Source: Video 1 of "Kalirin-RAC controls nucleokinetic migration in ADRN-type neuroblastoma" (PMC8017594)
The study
The authors use time-lapse imaging, RNAi and chemical inhibitors to ask how cultured human neuroblastoma cells migrate, and whether this depends on cell identity. Two identities are compared: adrenergic (ADRN) and mesenchymal (MES).

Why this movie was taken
It is part of the basic description of untreated cells moving on a flat surface (2D assay). Top panel: IMR-32_NM, an ADRN-type line. Bottom panel: SHEP_NM (SH-EP), a MES-type line. "NM" means nuclear marker: histone H2B fused to a fluorescent protein, shown green in the top panel and red in the bottom one, over a greyscale transmitted-light image showing the cell outlines. The paper does not explain any other colour. The panels have separate clocks: the top runs from 0 to 680 min (about 5 min per frame), the bottom from 0 to 2040 min (about 15 min per frame), so the same frame is not the same elapsed time and apparent speeds cannot be compared directly. Scale bars 20 µm.

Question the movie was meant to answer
As cells of each line move, where is the nucleus within the cell, and does its position change over time?

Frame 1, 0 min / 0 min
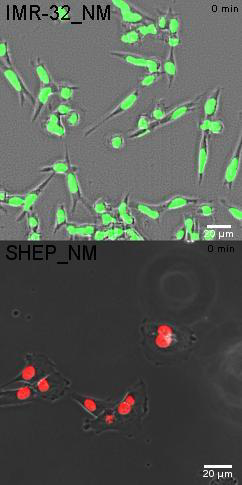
These human neuroblastoma cells crawl on a flat surface, where actin-driven protrusion, adhesion and actomyosin contraction must move the nucleus, the largest and stiffest cargo, along with the cell. In other migrating cells, the LINC complex couples the nucleus to actin and to microtubule motors, so it can be pulled from ahead, pushed from behind or held centrally. H2B binds chromatin, so the label shows where each nucleus lies within the transmitted-light outline.

The adrenergic IMR-32 cells are neuron-like: slim and often bipolar, with little cytoplasm around the nucleus and thin, tapering processes. Many nuclei are stretched along the cell axis, probably shaped by the narrow body, and some sit well off-centre, with a long process on one side and a short one on the other. Many cells touch or clump together.

The mesenchymal SHEP cells spread into broad, thin lamellae with ruffled edges, and their rounder nuclei lie some distance from those edges. Two cells appear to hold paired nuclei, either binucleate or overlapping neighbours, and one nucleus is dimmer and mottled, so its chromatin state is uncertain.

A single frame cannot show which end leads. Whether an off-centre nucleus is at the front or the rear, and whether it stays there, depends on the coming movement.

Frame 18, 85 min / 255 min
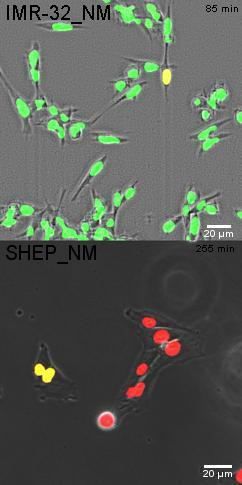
The SHEP cells are crawling, and their movement shows which end leads. One leaves the lower group behind a ruffled lamella, its nucleus just behind this front and a narrowing tail behind, until it reaches the upper cell and its neighbours string out in a chain. Actin probably drives the lamella while contraction draws in the rear. The lower paired nuclei separated, so they were neighbours; the upper pair stays in contact, so one binucleate cell and two overlapping cells both remain possible. At the chain's end, a cell still spread at 225 min is round by 240 min, around a round nucleus, probably entering mitosis, although detachment is possible.

Among IMR-32 cells, an isolated round cell becomes bipolar almost without travelling, and its nucleus elongates with it, supporting shaping by the narrow body. Another, compact at 10 min, elongates while its nucleus advances about 20 µm, trailing a long process, so this nucleus sits toward the front. The newly recoloured nuclei are probably cells the authors picked to follow; the IMR-32 one has moved only slightly.

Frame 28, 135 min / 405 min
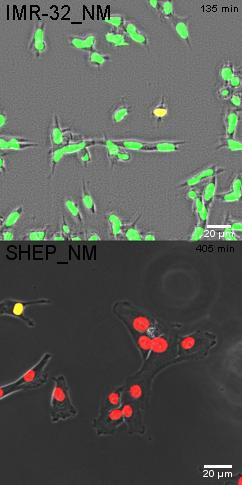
Mitosis is now confirmed in the SHEP cell that had rounded up: it cleaves into two joined daughters within 30 min, and by 360 min both have flattened beside their neighbours, having rebuilt their adhesions. The recoloured nuclear pair belonged to two separate cells, which pull apart by 300 min. One then spreads almost in place around a fairly central nucleus. The other migrates with its nucleus toward the rear, behind a ruffled front, until at 405 min the nucleus lies between processes, so nuclear position shifts as the protrusions are reorganised. The upper pair also parts by 315 min, its nuclei about 15 µm apart, so they too probably belong to separate cells.

The marked IMR-32 cell behaves differently. Its nucleus advances about 30 µm, staying near the front behind a short leading process while the trailing process stretches long and thin. Between 130 and 135 min that process disappears, the body becomes compact, and the nucleus changes from elongated to transverse. Rear adhesion probably failed, by contraction or breakage, releasing tension that had kept body and nucleus stretched. After 85 min all IMR-32 nuclei abruptly move about three times farther per frame, so the sampling interval probably lengthened and single-frame events may be slower than the clock implies.

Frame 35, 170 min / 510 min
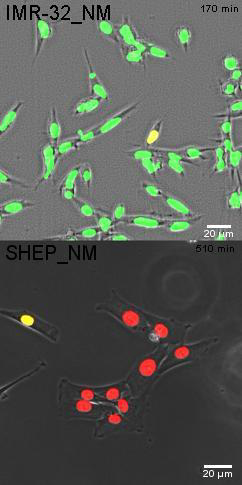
The marked IMR-32 cell repolarises from its compact state and again carries its nucleus at the front. The nucleus realigns lengthwise within 5 min and steps forward, pauses between about 145 and 155 min, then advances again, covering roughly 20 µm in all, while the process behind it lengthens. By 170 min a short leading process reaches the neighbouring chain. This stepwise advance suggests intermittent nuclear pulling or pushing. That chain broke by 140 min and its remaining nuclei shortened, supporting the idea that tension stretches body and nucleus together; it later linked to cells on its other side.

The marked SHEP cell withdraws its split processes and rebuilds one broad front. Its nucleus moves forward until 450 min, then slips back about 10 µm by 465 min while the front keeps extending, ending well behind it. Actin-driven protrusion and nuclear transport are therefore only loosely coupled here; rearward actin flow, which in wounded fibroblasts pulls the nucleus back through LINC complexes (PMC6357990), or rear tension could explain the slip. Another SHEP cell joins the lower group, and one leaves the field, its nucleus far ahead of a thin tail.

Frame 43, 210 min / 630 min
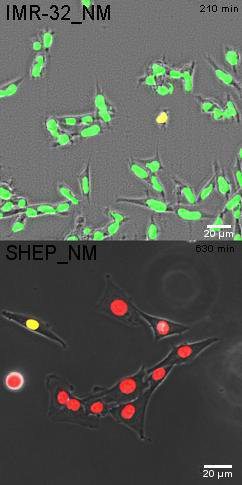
The marked IMR-32 cell reverses on meeting the chain, and its nucleus leads in both directions. The nucleus advances about 15 µm to the chain by 185 min, then by 190 min lies about as far back. Contact-induced repolarisation or recoil from a lost attachment could explain this. By 195 min a new process trails toward the chain; it then shortens and body and nucleus become compact, repeating the earlier cycle. An isolated neighbour extends a process while its nucleus stays put, so protrusion can precede nuclear movement.

The marked SHEP cell narrows its broad front, and with little net movement its nucleus becomes nearly central. The cell that had left returns toward its thin process, so that former tail was not permanently the rear. It rounds up by 630 min, perhaps for mitosis, though detachment is possible. Cells of the group slide past each other, some nuclei travelling nearly 35 µm one way and another nearly 30 µm the other; their contacts evidently allow rearrangement.

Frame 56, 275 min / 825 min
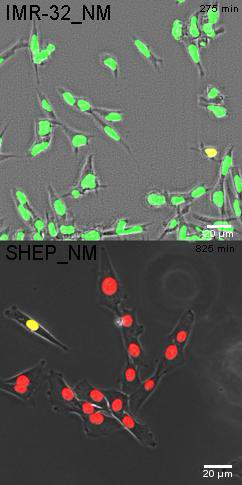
Division now dominates the SHEP population. The returning cell had indeed rounded for mitosis: by 645 min it has divided into two, and its daughters soon respread with their nuclei still touching. Others round up by 660 min, another probably by 720 min, and the nuclei in view rise from 11 to 16, fitting five divisions. This clustering could reflect shared cell-cycle timing or chance. Respread daughters elongate into chains, so mitosis resets adhesion, shape and nuclear position. The marked SHEP cell does not divide; its two ends retract and re-extend in turn, and its nucleus swings about 25 µm one way by 780 min and 18 µm back, ending near the centre where it began.

The marked IMR-32 cell extends a process toward where the chain had been, draws its nucleus into it by 235 min, then turns aside, travelling about 50 µm in all. The nucleus leads a lengthening process, slows between 240 and 255 min, then advances as that process is lost by 265 min. The nucleus becomes wedge-shaped, then compact, supporting repeated cycles of tension and rear release. Another cell extends from a cluster with its nucleus near the far tip, then probably recoils between 270 and 275 min, suggesting an elastic tether.

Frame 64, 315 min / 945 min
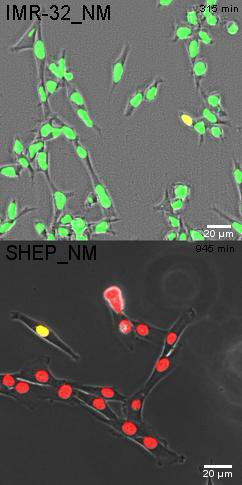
The marked IMR-32 cell reverses its usual order: it protrudes first and carries its nucleus afterwards. By 280 min body and nucleus have stretched again, the nucleus lying toward the rear of a long process. It hardly moves until 295 min, then advances roughly 20 µm between 300 and 310 min, turning wedge-shaped and shortening as it reaches the upper cluster. This fits traction building in the leading process, then pulling or rear contraction moving the nucleus abruptly. So even in this cell the nucleus is not always at the front.

The marked SHEP cell instead creeps about 8 µm in 120 min, its nucleus keeping pace near the centre. A neighbour behaves more like IMR-32: its nucleus advances about 15 µm ahead of a thinning tail, which disappears after 900 min. The left-hand group joins the main chain. The topmost cell rounds up by 915 min, its H2B signal filling the body; mitosis is likely, but detachment, death or out-of-focus light remain possible.

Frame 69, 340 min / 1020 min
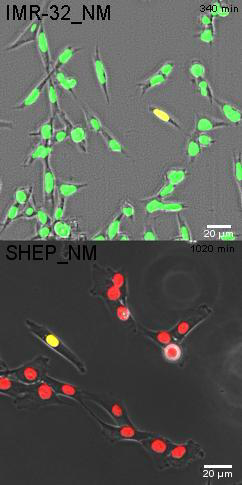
The marked IMR-32 cell backs away from the cluster and carries its nucleus at the front again. The nucleus stays compact and nearly still until 325 min, turns lengthwise as the cell repolarises, then speeds up, covering about 20 µm behind a short leading tip, with a process trailing toward the cluster. In the long chain nearby, a connection breaks by 325 min, and a stretched nucleus rounds within 5 min, again suggesting that tension shapes it.

The topmost SHEP cell was indeed in mitosis: it holds two nuclei by 960 min, and its daughters respread with their nuclei touching. The cell bridging the two groups rounds up by 1005 min, parting them, then shifts toward its upper neighbours, perhaps drawn by remaining tethers; mitotic entry is likely but unproven. Two chain cells slide past each other, their nuclei travelling nearly 30 µm in opposite directions. The marked SHEP cell speeds up modestly, its nucleus moving about 10 µm with the body and staying near the centre, slightly toward the rear.

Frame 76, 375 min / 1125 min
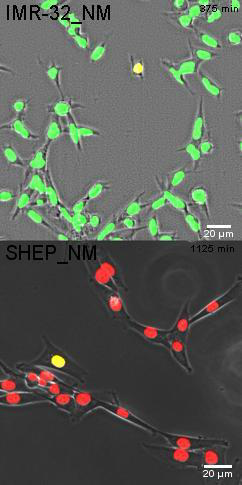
The marked IMR-32 cell completes another nucleus-led run, then stalls. Its nucleus covers roughly 40 µm, nearly all between 345 and 365 min. At 350 min it bends as the cell turns, consistent with a deformable nucleus steered around a corner. The trailing process shortens during the run, and by 370 min nucleus and body are compact, leaving short processes on both sides and no clear front. Nearby, the long chain parts by 370 min and its upper cells draw together, probably through released tension.

Mitosis is confirmed in the SHEP bridging cell: it is dividing by 1035 min, and its daughters respread by 1095 min, relinking with their neighbours. A left-hand cell rounds up by 1080 min; several small nuclei by 1125 min fit at least one division, though overlap prevents a count. The marked SHEP cell loses its spindle shape by 1080 min and broadens against that group. Its nucleus shifts about 15 µm but stays fairly central, so here nuclear movement accompanies whole-body reshaping.

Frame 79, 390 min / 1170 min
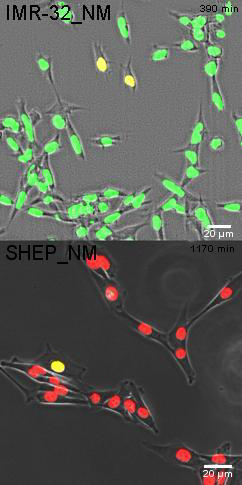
The marked IMR-32 cell leaves its stalled state in the opposite direction to its short leftover process, with its nucleus at the front. At 380 min that nucleus stretches crosswise and looks pinched, but it is single again at 385 min, so this was probably deformation, not division. It then covers about 10 µm by 390 min, drawing out a process behind it. A second marked cell, which probably broke from the upper chain, runs about 20 µm with the same nucleus-first layout, so the pattern is not peculiar to one cell.

In SHEP, the stretched cell linking the central and lower groups loses its lower attachment by 1155 min. Its tip then holds still while the nuclei of its group shift some 10–15 µm toward it, packing closer, perhaps through released tension plus active crawling. Two left-hand cells advance about 30 µm past the marked cell, whose nucleus moves only a few micrometres and stays central.

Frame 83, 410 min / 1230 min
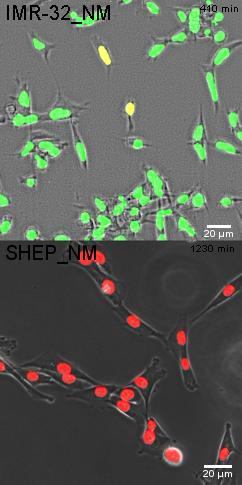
One marked IMR-32 cell keeps its nucleus at the front, then changes layout. Its nucleus rounds and advances about 25 µm, mostly between 395 and 405 min, then nearly stops as a process elongates toward the neighbour ahead. Protrusion now leads, leaving the nucleus at the rear, perhaps while new adhesions mature. The other's nucleus stays compact until 400 min, then stretches and moves about 7 µm back toward its old trailing process, making that process the new front.

In SHEP, protrusion leads throughout: the lowest cell of the central group forms a ruffled lamella by 1185 min, and its nucleus follows downward. A neighbour extends an opposing front, and two left-hand cells carry their nuclei 30–40 µm to join the group. The spread cell below rounds up between 1200 and 1215 min, probably entering mitosis, though detachment remains possible. The marked SHEP nucleus moves only about 6 µm as its body lengthens; its later recolouring probably means tracking ended.

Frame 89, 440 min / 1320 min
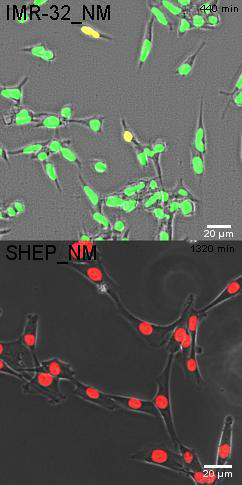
Both marked IMR-32 cells now run with the nucleus in front. In the lower one, the process that had grown ahead draws the nucleus in: by 415 min the nucleus is stretched and pinched, as if squeezing into the narrow process, and a new process trails behind. It creeps until 425 min, then jumps about 15 µm in 5 min as that tail disappears, fitting sudden rear release. After meeting the cluster, the nucleus becomes compact and by 440 min moves back about 10 µm toward a fresh process pointing away. The upper cell's nucleus covers about 20 µm toward its old trailing process, mostly without rounding.

Two SHEP cells migrate in tandem to the upper chain, nuclei travelling roughly 40 and 55 µm. The leader's ruffled lamella precedes its nucleus, and the follower closes up until the nuclei touch by 1290 min. A third cell stretches behind them, its nucleus staying near mid-body. The rounded cell was mitotic: two nuclei appear by 1245 min, and it is respreading by 1275 min.

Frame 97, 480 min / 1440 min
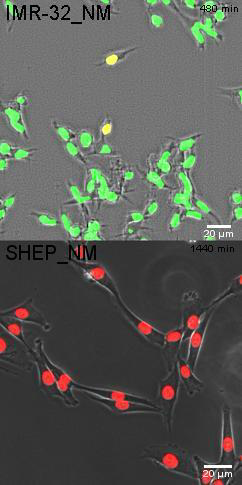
Both marked IMR-32 cells run toward an existing process, become compact, then reverse, so the nucleus-carrying end is not a fixed front. The upper nucleus covers about 25 µm, mostly between 445 and 455 min, toward the process that had lain behind it. It stays compact and slow until 460 min, then stretches and drifts back some 13 µm, compacting again by 480 min with a long process trailing. The lower nucleus leaves the cluster, covering about 25 µm by 465 min as its link to the cluster is lost. It stretches by 475 min, then jumps some 15 µm back within 5 min, suggesting contraction or elastic recoil. The large cluster splits by 475 min, probably through unbalanced traction.

Among SHEP cells, a left-hand cell rounds up by 1335 min and divides by 1365 min; its daughters respread beside their neighbours. Two chain cells slide into parallel, their nuclei converging by nearly 20 µm each yet staying near mid-body. The tall cell loses its lower tether with little nuclear shift, so here tension release barely displaces the nucleus.

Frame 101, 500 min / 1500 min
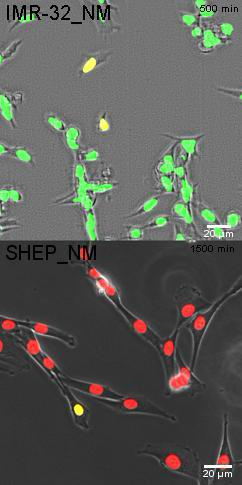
One marked IMR-32 cell carries its nucleus in front, while the other lets a process lead. The upper nucleus covers about 15 µm in the first 10 min, then slows while the process behind it remains. The lower nucleus first drops about 8 µm toward the cluster and rounds, then moves back some 10 µm toward a short process pointing away. At the top of the right-hand cluster, a cell held by processes on opposite sides acquires a triangular nucleus, suggesting tension from several directions.

In SHEP, a newly marked cell leaves its group, its nucleus and front advancing together about 20 µm. Its nucleus lies nearer the front, ahead of a lengthening tail, so its transport is steady rather than jerky. An upper-chain cell rounds by 1455 min and divides by 1485 min. The tall central cell rounds by 1485 min and probably divides, though overlap obscures it. Its neighbour's contact is then lost, but that neighbour's nucleus barely shifts, probably because its own adhesions hold.

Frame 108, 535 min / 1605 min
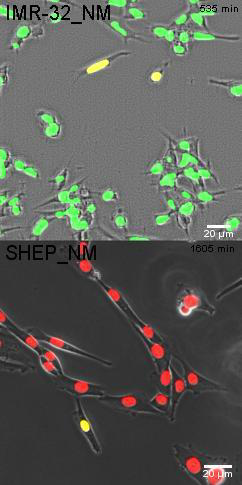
Protrusion now leads in both marked IMR-32 cells, with different nuclear responses. In the lower cell, the nucleus is pinched in two lobes by 510 min, as if squeezing toward the leading process, and hardly moves until 515 min. By 520 min it has jumped about 17 µm, becoming single and compact as its thin tail disappears. It then runs on at 11–12 µm per 5 min, covering about 60 µm in all. By 535 min it lies at the rear, with a short process ahead and no obvious tail. Rear release may therefore start a run, but sustained transport needs neither a stretched nucleus nor a long trailing process. The upper nucleus stretches but drifts only about 6 µm toward its formerly trailing, now lengthening process.

The marked SHEP cell extends its front about 20 µm while its nucleus advances about 13 µm, shifting from near the front to mid-body as the tail shortens. The central division is confirmed. A left-hand cell rounds by 1560 min, divides by 1575 min and respreads by 1605 min. An upper-chain daughter travels about 40 µm along the chain. The rounded upper-right cell probably divides, though overlap leaves fragmentation possible.

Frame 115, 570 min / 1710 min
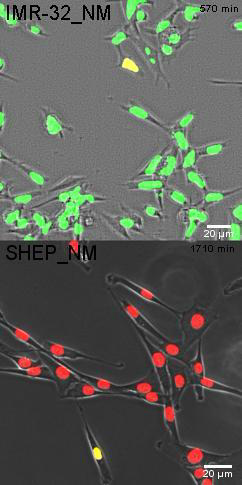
The marked IMR-32 cells use two gaits. The compact cell's nucleus covers about 33 µm in 10 min, following its short leading process into the upper cluster, where it is no longer marked. The stretched cell barely moves until 540 min. Within 5 min its nucleus then jumps about 17 µm toward the longer process as both processes shorten and the body compacts, fitting stored tension released by rear detachment or contraction. It then turns nearly in place, becoming wedge-shaped where a neighbour's process reaches it. The right-hand cluster splays into stretched cells, and one pulls out nucleus-first.

The upper-right SHEP division is confirmed: two small nuclei separate beside a larger-nucleated neighbour, and the daughters crawl apart behind opposing processes. The marked nucleus and front each advance about 20 µm while the tail stretches, so the nucleus again lies forward. A central cell compacts, then slides about 50 µm leftward past its neighbours, though overlap makes its identity less certain. The upper chain parts by 1680 min without an abrupt nuclear shift, again suggesting strong local adhesion.

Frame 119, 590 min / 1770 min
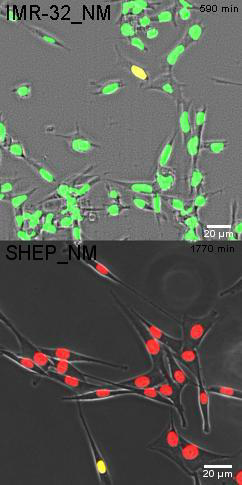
The IMR-32 cells again show nucleus-first movement. The marked cell's nucleus goes from wedge-shaped to elongated by 575 min and advances about 8 µm by 580 min. It then stalls against a neighbour, trailing a lengthening process. The cell that left the right-hand cluster loses its long tail by 575 min and its nucleus compacts. It then keeps travelling, about 29 µm in all, so rear release did not simply cause recoil. Another cell leaves the upper cluster with small nuclear lobes that appear to merge into one compact nucleus, probably by squeezing along its thin body, although overlap is possible.

In SHEP, a cell right of the central group separates protrusion from nuclear transport. Its front gains about 18 µm by 1740 min while the nucleus gains 6 µm; then the front slows and the nucleus catches up by about 17 µm. This lag resembles IMR-32, but without a jump. The upper cell carries its nucleus steadily, about 40 µm, drawing out a thin tail. The marked nucleus advances about 10 µm while its tail stays anchored.

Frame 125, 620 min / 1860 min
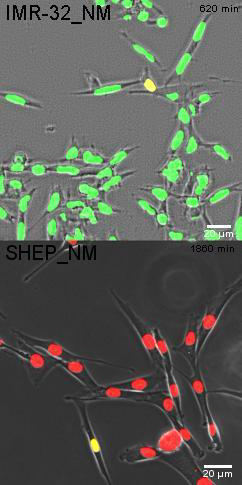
One IMR-32 cell shows the nucleus withdrawing before it advances. The marked nucleus slips back about 8 µm by 600 min and stretches along the body, then reverses and moves about 20 µm toward its neighbour, becoming wedge-shaped and finally compact by 620 min. This fits tension building up, then contraction or rear release. The cell beside it lengthens processes at both ends, and its nucleus elongates with almost no travel, as expected if opposing pulls balance.

In SHEP, the marked nucleus moves steadily back about 16 µm toward the still-anchored tail, so the forward position was temporary. The top cell loses its long tail by 1800 min as its nucleus steps about 20 µm, then points a process in a new direction; here rear release may have helped. Two central cells slide past each other, their nuclei covering about 30 and 40 µm in opposite directions. The large-nucleated lower cell rounds up by 1845 min, and H2B signal fills its body by 1860 min, so mitosis is likely but unproven.

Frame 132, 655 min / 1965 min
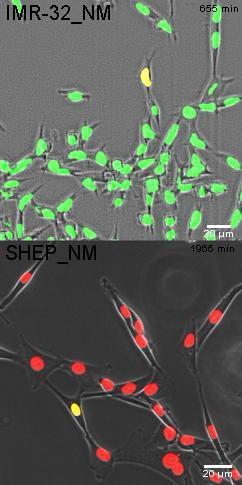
The marked IMR-32 cell turns away from its neighbours by protruding first. A leading process is evident by 630 min, while its nucleus elongates and turns along the body but hardly moves until 650 min; it then advances about 6 µm and becomes half-moon-shaped, consistent with pulling or uneven compression. The stretched neighbour compacts within 5 min, and by 630 min two smaller nuclei lie about 25 µm apart in separate cells. That is very fast for mitosis and no rounding is visible, so the earlier single elongated nucleus may have been two overlapping ones, although division remains possible. Processes bridge the two lower clusters before their cell bodies close the gap.

In SHEP, mitosis is confirmed: the rounded cell cleaves by 1890 min and its daughters respread by 1920 min. The marked nucleus glides about 30 µm toward the former tail, now the front, yet ends near mid-body. The lower neighbour moves about as far to contact its rear. An upper-left cell's nucleus follows a long-established leading process steadily, without jumps.

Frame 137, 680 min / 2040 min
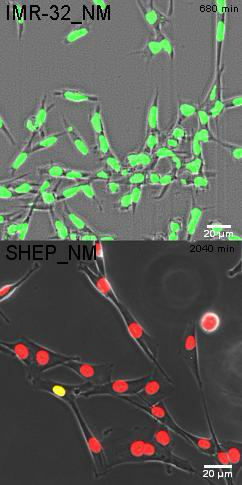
The marked IMR-32 cell turns its earlier protrusion into a nuclear jump. Its nucleus advances about 7 µm by 660 min, then about 13 µm in 5 min as its link to the cluster is lost, fitting rear release. It slows on reaching the upper cells and compacts. Below, a cell at the cluster edge grows a long process outward while its nucleus stays in place, and an isolated cell lengthens with little travel, its nucleus stretching too, so protrusion again comes before nuclear transport.

In SHEP, the marked nucleus glides about 17 µm, turning with its body and staying near mid-body. A central cell's nucleus appears to slide about 35 µm past a neighbour by 1995 min, and the upper-right spindle cell is rounding by 2010 min, probably for mitosis, which the movie ends too early to confirm.

Overall, nuclear position is dynamic in both lines. Marked IMR-32 nuclei often lie toward one end, stretch or pinch, and jump up to 18 µm between frames. Marked SHEP nuclei stay rounder, move at most about 10 µm per frame and repeatedly return to mid-body, but their pace also varies, and 15-min sampling could hide brief jumps.

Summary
Both neuroblastoma lines crawl by coupling protrusion, adhesion and contraction to transport of a large, deformable nucleus. The adrenergic IMR-32 cells are slim and repeatedly polarise, stretch, move, compact and reverse. In the marked cell, the nucleus advanced about 30 µm by 135 min before the trailing process vanished and the body compacted. Similar cycles followed, including protrusion-first runs at 280–315 and 630–665 min. Migrating neurons likewise alternate process extension with abrupt movement of the cell body, using tension in the leading process, weaker rear adhesion, actomyosin and dynein (PMC7490296). Tension and rear release could drive the IMR-32 jumps, although the compact run at 520–545 min shows that a long tail is not needed once moving.

The mesenchymal SHEP cells began as spread cells with ruffled lamellae and often became spindle-shaped and linked in chains. Their nuclei mostly moved with the body, although one slipped back about 10 µm at 450–465 min and swung 25 µm and back at 690–825 min. Mitosis repeatedly interrupted migration, with about five divisions fitting the counts at 630–825 min; daughters respread within roughly an hour. Actin, myosin and LINC-complex roles are inferred from other work, since only chromatin was labelled.

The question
The movie answers the question partly. Nuclear position changes in both lines. IMR-32 nuclei often lie toward one end, usually the front during runs (85–135, 340, 390 min), but sometimes at the rear while a process leads (295, 535 min). They change ends when cells reverse, and single-frame steps reach 18 µm against a median of 3–4 µm. Followed SHEP nuclei were rearward at 405 min, near-central at 825 min, forward at 1710 min and near mid-body again at 1965–2040 min. Their steps stay below about 10 µm, but one marked SHEP cell was just as uneven relative to its own average pace, so "bursts versus glides" is only a difference of degree here.

Timing is the main limit. After 85 min each IMR-32 frame holds as much change as three to four earlier frames, across the whole field, and two IMR-32 panels of Video 5 change pace at the same frame. The interval probably lengthened although the clock did not, so IMR-32 speeds and "5-min" jumps should not be taken literally or compared with SHEP. The movie also follows only a few selected cells, and crowding obscures cell ends.

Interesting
First, IMR-32 nuclei briefly looked pinched or two-lobed, then single again (380, 415, 510 min), and marked nuclei reached aspect ratios above 3, whereas marked SHEP nuclei stayed below 2. They may squeeze into narrow processes. A soft lamina is one guess, though the lamin A/C promoter is not methylated in IMR-32 (PMC5397038). I am moderately confident of the deformation; overlap or a binucleate cell could mimic lobes. Confocal imaging with a lamin label, and lamin A/C overexpression, would test this.

Second, rear loss had different effects: IMR-32 nuclei often jumped or compacted (135, 265, 545 min). Some SHEP nuclei barely shifted when links broke (1500, 1680 min), but the marked one moved about 10 µm when an end retracted (690, 780 min). Local adhesion may decide the outcome. Confidence is low to moderate. Laser-cutting tails while imaging paxillin, with and without myosin II inhibition and at matched, verified frame rates, would test it.

Third, SHEP divisions clustered at 630–825 min, and daughters often rejoined chains. This could reflect shared cell-cycle timing, while rejoining could preserve contacts. Confidence is high for the divisions but low for synchrony. Many more lineages with a FUCCI reporter would test timing; labelling N-cadherin would test whether contacts persist through mitosis.

